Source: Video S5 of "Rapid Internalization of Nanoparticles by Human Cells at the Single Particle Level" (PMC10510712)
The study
The authors expose cultured human embryonic kidney (HEK) cells to 40, 100 or 200 nm carboxylated polystyrene nanoparticles, coated with serum biomolecules, and follow single particles at the outer cell membrane by live confocal and super-resolution STED microscopy.

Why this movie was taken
It is a super-resolution check on events recorded by confocal microscopy. It is a single-panel, two-colour live STED recording of a small segment of the outer membrane of an untreated HEK cell at 37 °C, with particles still in the medium. Red: the membrane dye Abberior Star 580-DPPE, which may also label membrane inside the cell. Cyan: 40 nm dark red fluorescent nanoparticles. The white arrow marks the particle of interest. Six frames, with printed times from 0 s to 5 s, so about 1 s apart. Scale bar 2 µm. The frames do not label which side of the membrane is the cell interior.

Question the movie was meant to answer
Where is the marked particle relative to the outer cell membrane, and does that change over these few seconds?

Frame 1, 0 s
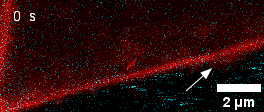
The outer membrane of a living HEK cell is the boundary being tested here: a lipid bilayer about 5 nm thick, backed by cortical actin and covered by a glycocalyx. The dye-lipid DPPE marks it as a narrow, continuous, nearly straight band, broader than the real bilayer because of optical blur. The side with diffuse DPPE haze and a few brighter patches, possibly internal membranes, is probably the cytoplasm. The darker side is probably medium, since the nanoparticle signal there forms short dashes along the scan direction, as expected if freely diffusing 40 nm particles cross the beam within a line or two. A second membrane band meets the first at one end, perhaps a neighbouring face of the cell or a contact with another cell.

Serum proteins coat these particles, so the cell meets a biomolecular corona rather than bare polystyrene. In other cells, such particles can bind the surface, detach, or enter by endocytosis. A clathrin-coated pit takes about a minute to form and pinch off (PMC2731173), but polystyrene particles of 20-45 nm have been found inside HEp-2 cells within about 5 s of being added, by a dynamin-dependent route (PMC3637372). The recording asks which side of the membrane one particle occupies over 5 s.

At 0 s the membrane is unbroken, with no clear pit or bud at the marked site. No compact particle stands out there yet; the scattered single-pixel nanoparticle-channel signal over the membrane and cell is probably mostly noise or dye bleed-through.

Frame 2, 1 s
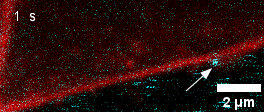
A nanoparticle has now reached the cell surface at the marked site and is held there, at least briefly. Its compact signal, roughly 0.2-0.3 µm across and absent at 0 s, overlaps the medium-facing flank of the DPPE band, with its centre about 0.2 µm outside the band's midline. Arrival within a second needs no cellular transport, because a free 40 nm particle can diffuse several micrometres in that time. The signal spans several neighbouring scan lines, whereas particles in the medium still leave mostly short dashes, so this one is probably slowed near the surface. Corona proteins may be binding the glycocalyx or a receptor, but a weak encounter or a small cluster would look similar.

The membrane shows no clear pit or bud here. Slight dimming of the DPPE band beside the particle is within the noise, and a faint DPPE fringe outside the band, perhaps a tilted membrane edge, was already present. Nothing yet indicates entry.

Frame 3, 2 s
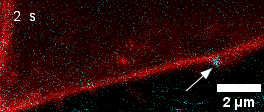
The cell surface is still holding the nanoparticle one second later, which makes binding more likely than a passing encounter. A free 40 nm particle would probably have diffused micrometres away, as the dashes in the nearby medium did, yet this signal stays within about 0.1 µm of its earlier position. Replacement by a second particle at the same spot is possible but less likely. The signal is now more scattered and less solid, perhaps because the particle jiggles on a flexible tether or sits slightly out of focus, though noise could do the same.

The particle remains on the medium-facing flank of the DPPE band, which is unbroken and shows no resolved pit. The faint DPPE fringe beside it means a tilted fold of membrane could blur the boundary here.

Deeper in, a DPPE-bright patch appears about 0.3 µm from its previous position, probably a mobile endosome, supporting that side as cytoplasm. It carries no clear nanoparticle signal.

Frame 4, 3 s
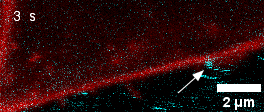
The cell surface still holds a nanoparticle on its outer side, but the attachment is not fixed: the compact signal has moved about 0.3 µm along the membrane in one second, while the DPPE band stayed put. If it is the same particle, it is probably sliding with a mobile receptor or lipid, or rebinding across the glycocalyx. That step is far shorter than free diffusion would allow. Its centre remains about 0.2-0.3 µm outside the band's midline, with no resolved inward movement, pit or bud. Some signal overlaps the band, but blur, particle motion or the tilted membrane fringe could explain this, so it does not show crossing.

The signal now stretches away from the membrane, and bright dashes lie just beyond it in the medium. These are probably free particles passing by, but they could record this particle coming loose during the scan. Exchange with a newcomer is therefore harder to exclude than at 2 s, and the binding looks weak or mobile.

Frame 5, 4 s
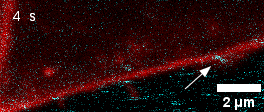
The nanoparticle stays at the cell surface but has moved back along it: its signal now lies about 0.4-0.5 µm along the membrane in the opposite direction to the previous step, within about 0.2 µm of where it sat at 1-2 s. A step out and a step back fit random sliding or repeated rebinding, probably through the glycocalyx or a receptor drifting in the membrane, better than directed transport, though replacement by another particle remains possible. The signal forms an oblique streak, as if the particle moved during the scan, or two particles lay side by side.

The near end of the streak overlaps the DPPE band, about 0.1 µm outside its midline, while the rest stays on the outer fringe. The particle may be closer to the bilayer, but the shift is within blur and the membrane shows no resolved pit, so this is not entry.

Inside the cell, a DPPE-bright patch sits about 0.9 µm from an earlier one, perhaps a motor-driven endosome or a different vesicle coming into focus. Elsewhere along the membrane, about 4 µm from the marked particle, a fainter nanoparticle-channel cluster lies about 0.3 µm inside the band. It is denser than scattered noise should produce, so it may be a second particle inside the cell or at a tilted part of its surface; one frame cannot say which.

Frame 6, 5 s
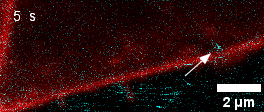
The nanoparticle signal has switched sides: it now lies on the cytoplasmic side of the HEK cell membrane, about 0.3 µm inside the DPPE band's midline. It shifted roughly 0.5 µm in a second, mostly across the band rather than along it as before, and this is larger than the blur that limited the earlier readings. If this is the same particle, it has probably been internalised. The inside signal is only about half as bright as at 1-4 s, so the particle may be slightly out of focus or crossed the scan only briefly.

How it crossed is unresolved. The membrane band keeps its earlier width and, within noise, its brightness wherever the arrow leaves it visible, and no pit or DPPE-rich coat is resolved around the particle. A clathrin-coated pit normally needs about a minute (PMC2731173), but dynamin-dependent uptake of polystyrene nanoparticles within about 5 s is known in HEp-2 cells (PMC3637372), so a fast endocytic carrier is plausible. A small pit may have formed unseen at 1-4 s, or the particle may have passed through the bilayer directly; neither is shown.

A particle lying above or below a tilted membrane could also appear inside, and fainter signal remaining on the band and its outer flank leaves exchange possible. With only one frame inside, entry is likely, not proven.

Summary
The outer membrane of this HEK cell bounds the cytoplasm and can hold protein-coated particles, probably through its glycocalyx or receptors. At 0 s no nanoparticle stands out at the marked site. At 1 s one appears about 0.25 µm outside the membrane's midline, and a signal remains there at 2 s, suggesting weak binding. It shifts about 0.3 µm along the membrane by 3 s, then 0.4-0.5 µm back the opposite way by 4 s, ending closer to the bilayer; this fits random sliding or rebinding better than directed transport. At 5 s the signal, about half as bright, lies about 0.3 µm on the probable cytoplasmic side. The membrane stays continuous where visible, with no resolved pit and no measurable change in its width, although the arrow hides part of it at 5 s. If this is one particle, it entered between two frames. That is faster than a clathrin-coated pit, which takes about a minute (PMC2731173), but rapid dynamin-dependent uptake of polystyrene nanoparticles within about 5 s is known in HEp-2 cells (PMC3637372). Whether this particle used a small endocytic carrier or crossed the bilayer directly is not shown.

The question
The marked nanoparticle is outside or against the outer membrane at 1-4 s and apparently inside at 5 s, so its position changes from the medium-facing to the probable cytoplasmic side. The movie answers this partly. The frames at 1-4 s support surface contact, and 5 s supports entry, because the roughly 0.5 µm shift exceeds the blur. However, only one frame shows the particle inside, the crossing falls between frames, and the cytoplasmic side is inferred from DPPE haze and mobile patches. Fainter signal stays on the outer flank at 5 s, and another, weaker cluster appears inside the band elsewhere at 4 s and is not clear before or after. Exchange with another particle, or a particle above or below a tilted membrane, could therefore give the same picture.

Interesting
1. The cell has a thin DPPE-labelled process reaching into the medium, faint at 0-2 s and brighter at 3-5 s, when about 1 µm of it is in view and its tip swings roughly 0.4 µm sideways. It could be a filopodium, a retraction fibre or a membrane tubule moving into focus. I am fairly sure it is present, unsure of its identity. Actin labelling with fast z-stacks would help.

2. The membrane near the entry site has a diffuse outer fringe in every frame, reaching about 0.5 µm into the medium, and the particle sits over it at 1-4 s. A fold or ruffle could favour particle capture, or merely create apparent entry by tilt. Confidence is low. Three-dimensional STED and a membrane-tension or actin perturbation would test this.

3. A bright DPPE-labelled patch inside the cell lies about 0.9 µm from its earlier site between 3 and 4 s and is gone from there at 5 s. It may be a motor-driven endosome passing through focus, or a different vesicle entering it; confidence is moderate to low. Faster imaging with Rab5 or Rab7 markers and nocodazole would distinguish these and show whether particles join such vesicles.

